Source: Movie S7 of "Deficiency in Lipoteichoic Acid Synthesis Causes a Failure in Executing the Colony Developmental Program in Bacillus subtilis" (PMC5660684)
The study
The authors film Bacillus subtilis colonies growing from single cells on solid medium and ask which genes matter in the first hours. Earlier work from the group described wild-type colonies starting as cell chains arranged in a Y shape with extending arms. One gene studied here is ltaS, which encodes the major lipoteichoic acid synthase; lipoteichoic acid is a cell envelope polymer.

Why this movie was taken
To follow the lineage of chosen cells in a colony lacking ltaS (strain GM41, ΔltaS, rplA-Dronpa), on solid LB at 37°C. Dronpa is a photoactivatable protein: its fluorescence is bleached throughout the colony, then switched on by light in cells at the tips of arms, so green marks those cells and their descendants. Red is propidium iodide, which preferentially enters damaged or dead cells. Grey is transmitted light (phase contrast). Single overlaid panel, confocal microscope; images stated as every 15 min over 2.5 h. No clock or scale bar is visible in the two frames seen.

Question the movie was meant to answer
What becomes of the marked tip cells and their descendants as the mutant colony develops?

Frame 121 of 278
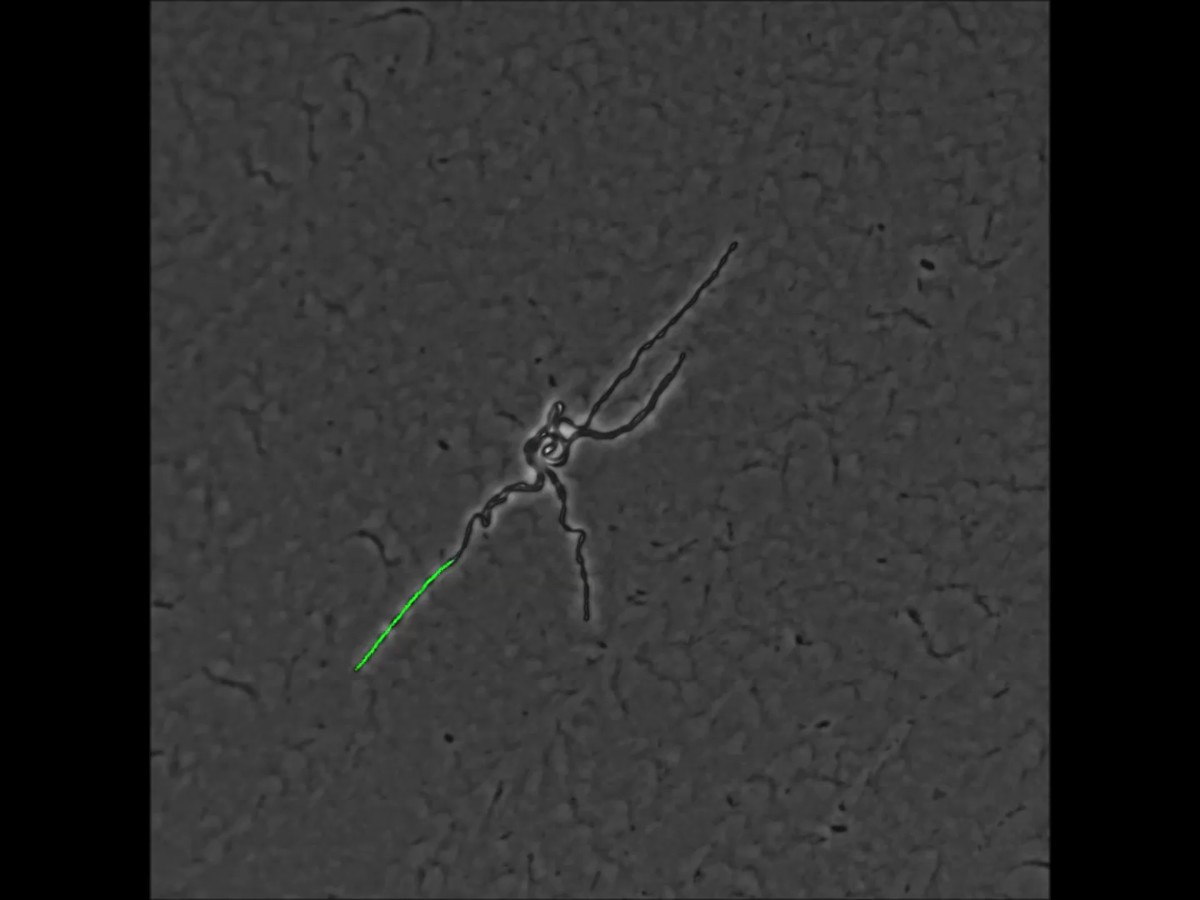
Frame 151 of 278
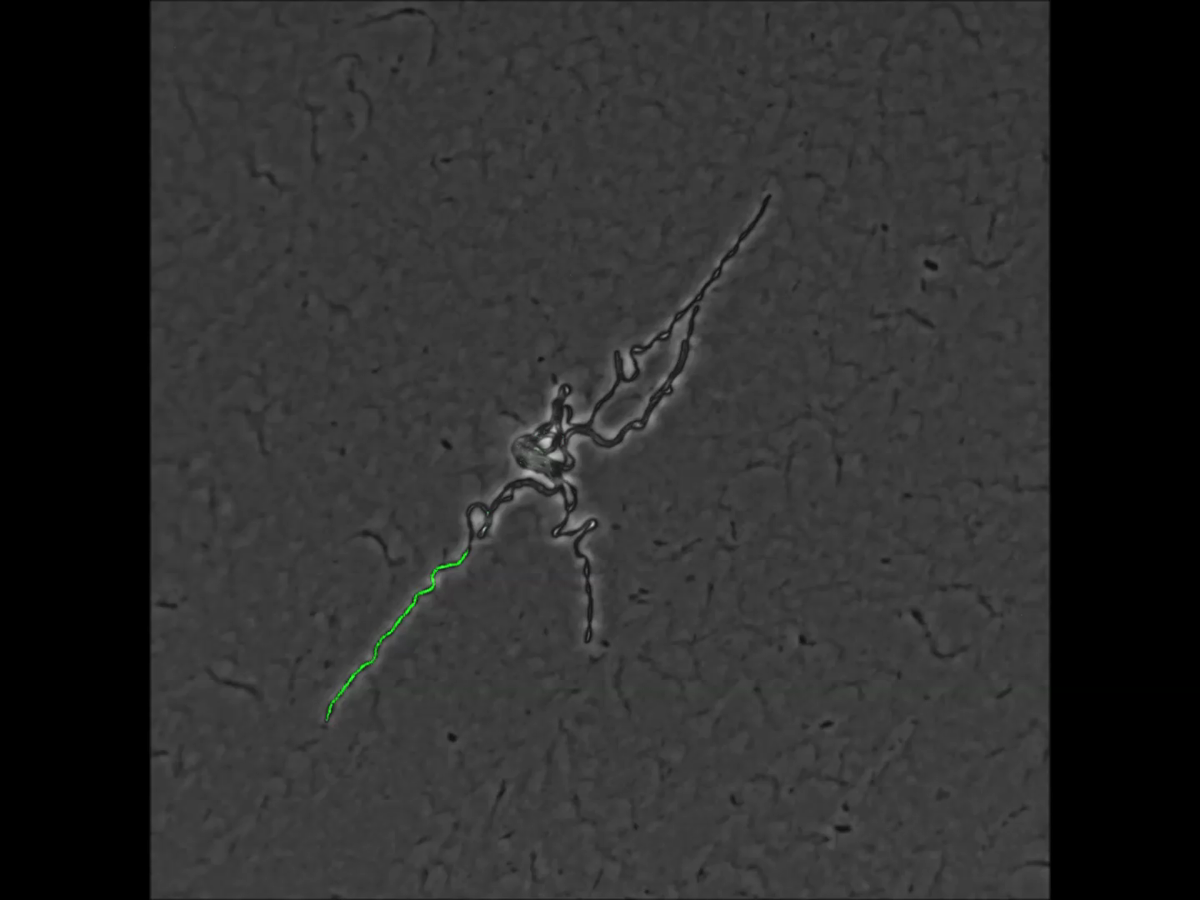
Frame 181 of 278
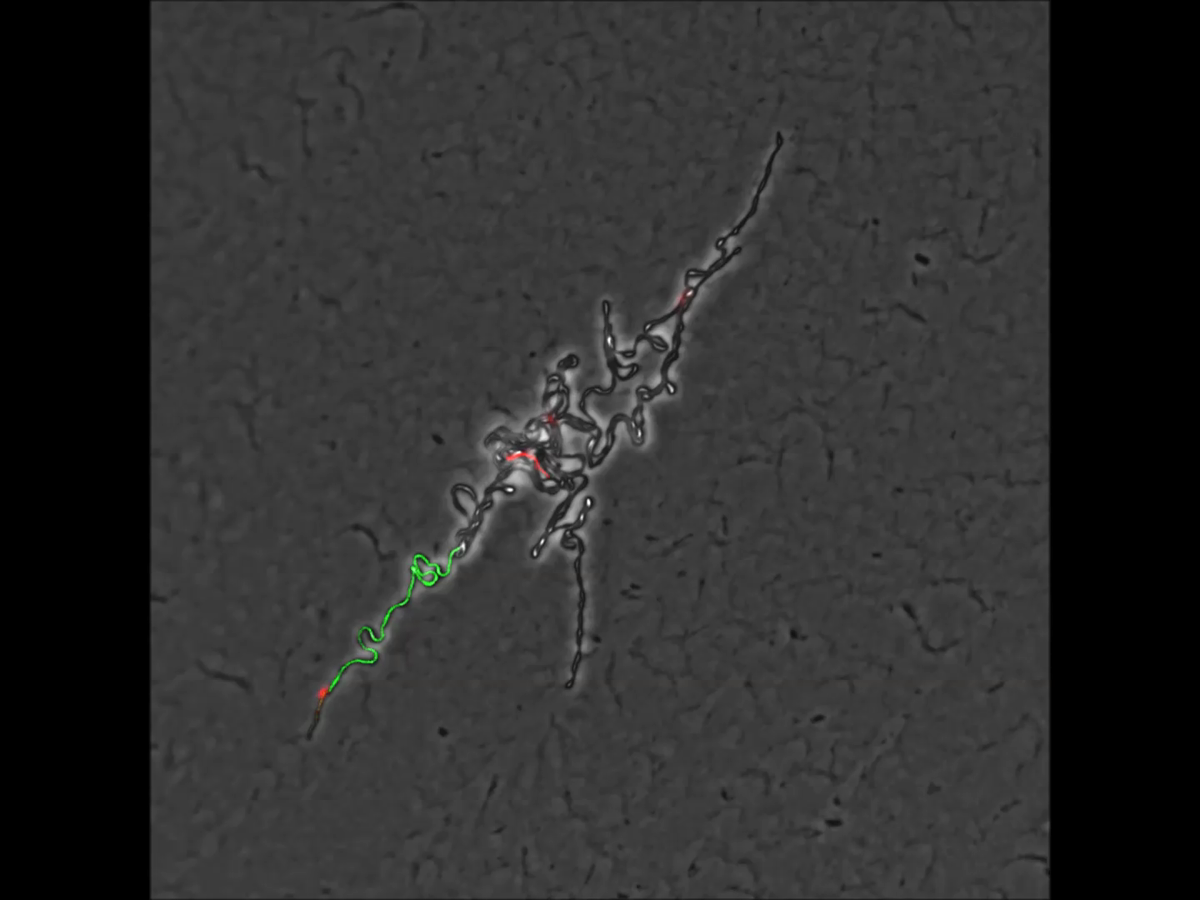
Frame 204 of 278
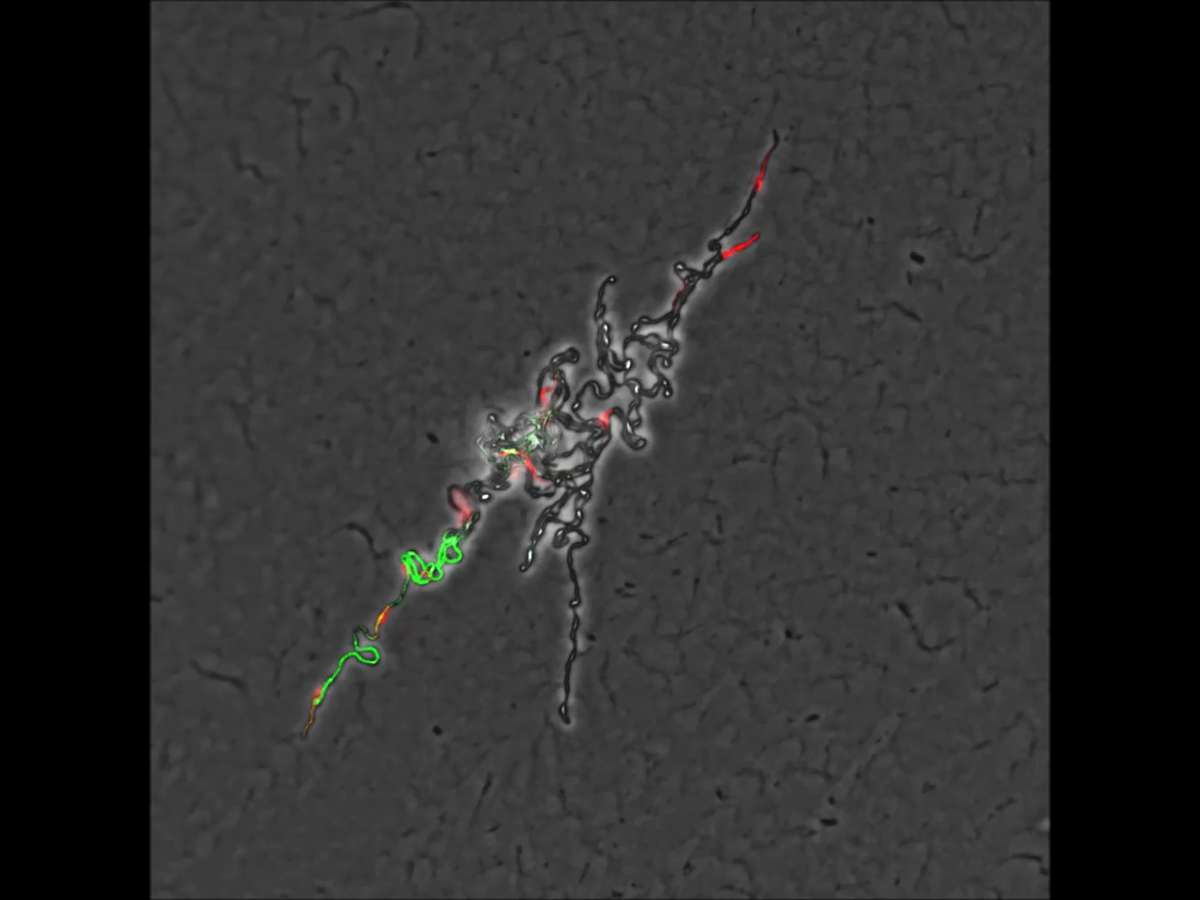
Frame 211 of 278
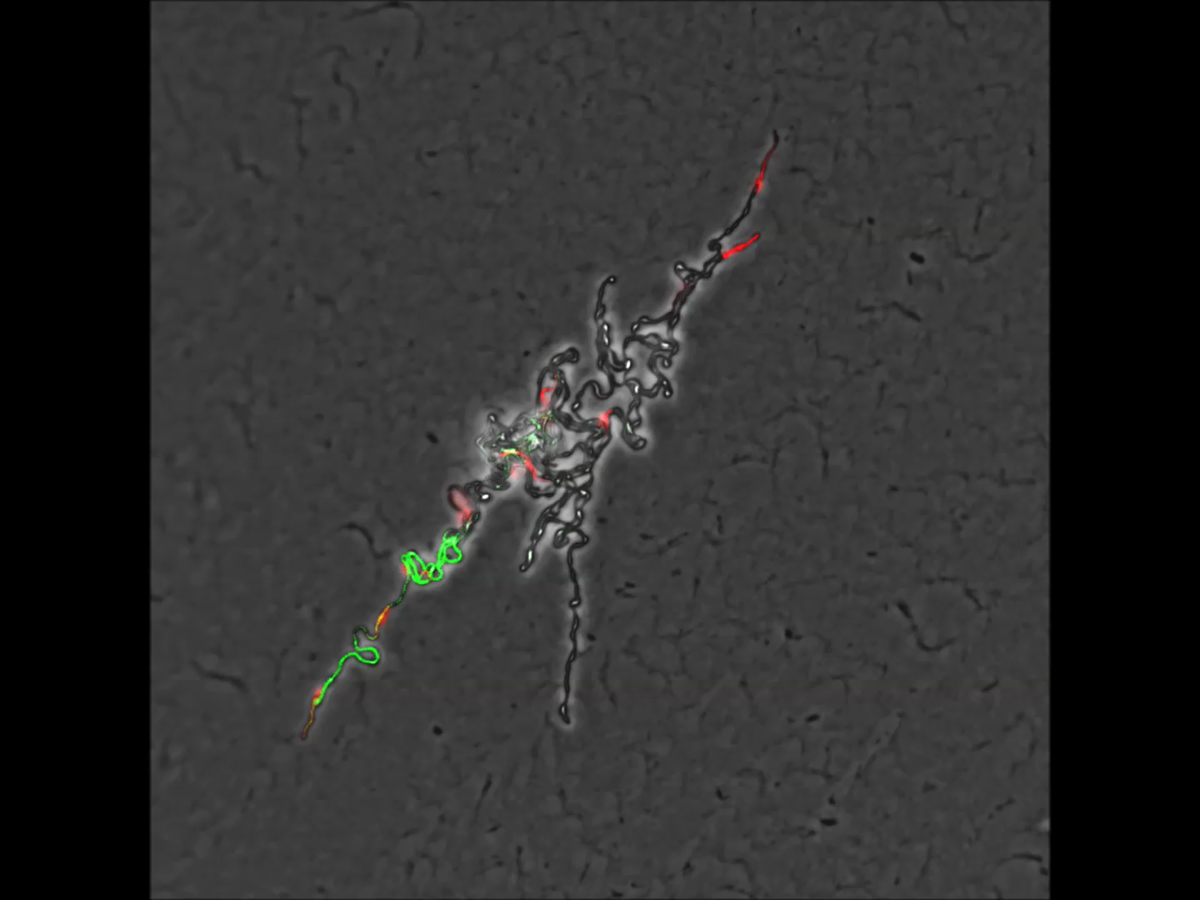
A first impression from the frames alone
Arm leadership switches: the two long arms stall in parallel while the shortest, most folded arm speeds up. Seen: judged by eye across the successive images after frame 121, the marked tip and the opposite longest tip first advance by similar amounts. Each then advances less at every step and is almost stationary by frame 204. The nearest arm, which was zigzagging and lagging at frame 151, keeps extending, and its last steps look at least as large as its earlier ones. It stays free of propidium iodide. The longest arm also slows before dye is visible at its outer end, so slowing before staining is not peculiar to the photoactivated cells. Inference: either arms stall at a certain length or age, or cells at the first-formed ends sicken together, leaving the later fold-built arm to extend. The notes report these arms separately but not the parallel slowing or the exchange of leadership.

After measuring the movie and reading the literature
Two long arms slow together before dye entry
In one mutant bacterial colony the two longest cell chains slowed together before their tips took up a death dye, then stopped as the tips died, while a shorter looped chain kept growing outward but never overtook them.

The limits come first. This is one colony, chain length could be measured in one of its four arms, and the other tracked mutant movie does not show the pattern. The mechanical cause is untested.

B. subtilis colonies begin as cell chains that push arms outward. Without LtaS the arms reach less far, and the authors blame mainly tip death. The first reader proposed that the two long arms stall in parallel while the shortest takes the lead.

The movie has ten images. After drift correction, 2 of 2 long arms advance alike (59 and 56 px per image), slow together (21 and 34, then 5 and 26) and end still (1 and 2). The slowing precedes dye entry by one to two images. The final stop coincides with dye entry, so it can be death itself. The lower arm runs 40, 32, 23, 22, 29, 36. It recovers an earlier rate and ends at 284 px reach against 377 and 391, so leadership never switches. An omitted fourth, fold-derived arm ends strongly dye-positive, though its tracing across the long arm is uncertain.

In the marked arm, contour grows 87 px while the tip advances 21, with visible bending and no dye. Growth going into bends is the best account of the slowing, and agrees with work showing that growing chains buckle above a friction-dependent length (PMC6533293). Two measurements weaken it: the chain was already gaining more than its tip advanced at full speed (93 against 59), and its growth factor eased from 1.61 to 1.36 as the tip slowed.

Comparison movies narrow the claim. In wild-type Movie 2, 3 of 3 arms slow together, from 106-114 to 60-84 px, and keep going, so parallel slowing is not mutant-specific. In ΔltaS Movie 4, 2 of 2 long arms stop at different times, each at its own death; one was still moving about 90 px per image just before, with a coiled base. In ΔltaS Movie 3, by eye, old ends die before a looped side arm grows out.

The source already states that tips fail to extend and then perish, that chains curl without death, and that a third arm can stay unstained. It shows one arm stopping at death while its opposite continues (Fig S4B). I found no arm rates in it. Its old-pole model would spare hairpin tips; here 1 of 2 fold-derived arms fits.

Verdict: the parallel slowing is real in this colony, the wording is overstated, and the result is a small quantified addition to what the paper describes.

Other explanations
1. Sickening of the original chain ends (the paper's old-pole model), slowing growth before dye entry: about 30%. For: the two stalled arms are the original ends; all 4 tracked ΔltaS long arms in Movies 4 and 7 end with tip death; growth factor eases before PI; the lower tip is a hairpin loop in images 6, 8 and 9 and never stains. Against: the marked chain still gains 87 px in the slowing interval; the fold-derived fourth arm's apparent end is PI-positive, though its identity where it crosses the long arm is uncertain.
2. Fixed arm age or length limit: about 8%. Movie 4 arms stop at different times.
3. Photoactivation or PI toxicity: about 5%. The unmarked arm stalls too; arms also die in Movie 3, whose legend names neither Dronpa nor PI.
4. Drift, focus or repeated-image artefact: about 2%. Local residual drift is 1 px or less.

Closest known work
PMC5660684 (opened; source, nearest): same mutant; failure to extend before death, curling without death, unequal fate of arms. Left as new: arm-by-arm rates for this colony, and the parallel slowing one to two images before dye entry.
PMC6533293 (opened, passages): growing B. subtilis chains buckle locally above a friction-dependent critical length and extended arms repeat it. Same: growth goes into folds once a chain is long. Differs: chaining biofilm strain at 21°C, not ΔltaS, no tip death in the passages read.
PMC4403855 (opened, passages): filamentous loops of chain bundles push away from the colony edge. Differs: thick bundles during sliding, no ΔltaS tip death in the passages read.

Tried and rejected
Threshold tip tracker: failed once tips dimmed and halos merged. Drift as cause: rejected. Exchange of reach: rejected. Synchronous stalling as a general ΔltaS feature: 0 of 1 in the other tracked ΔltaS movie. Parallel slowing as mutant-specific: rejected, 3 of 3 wild-type arms do it in Movie 2. Stalling before death as a general ΔltaS rule: narrowed to slowing before PI in 2 of 2 long arms of Movie 7; Movie 4 goes against it. Searches found no closer paper.

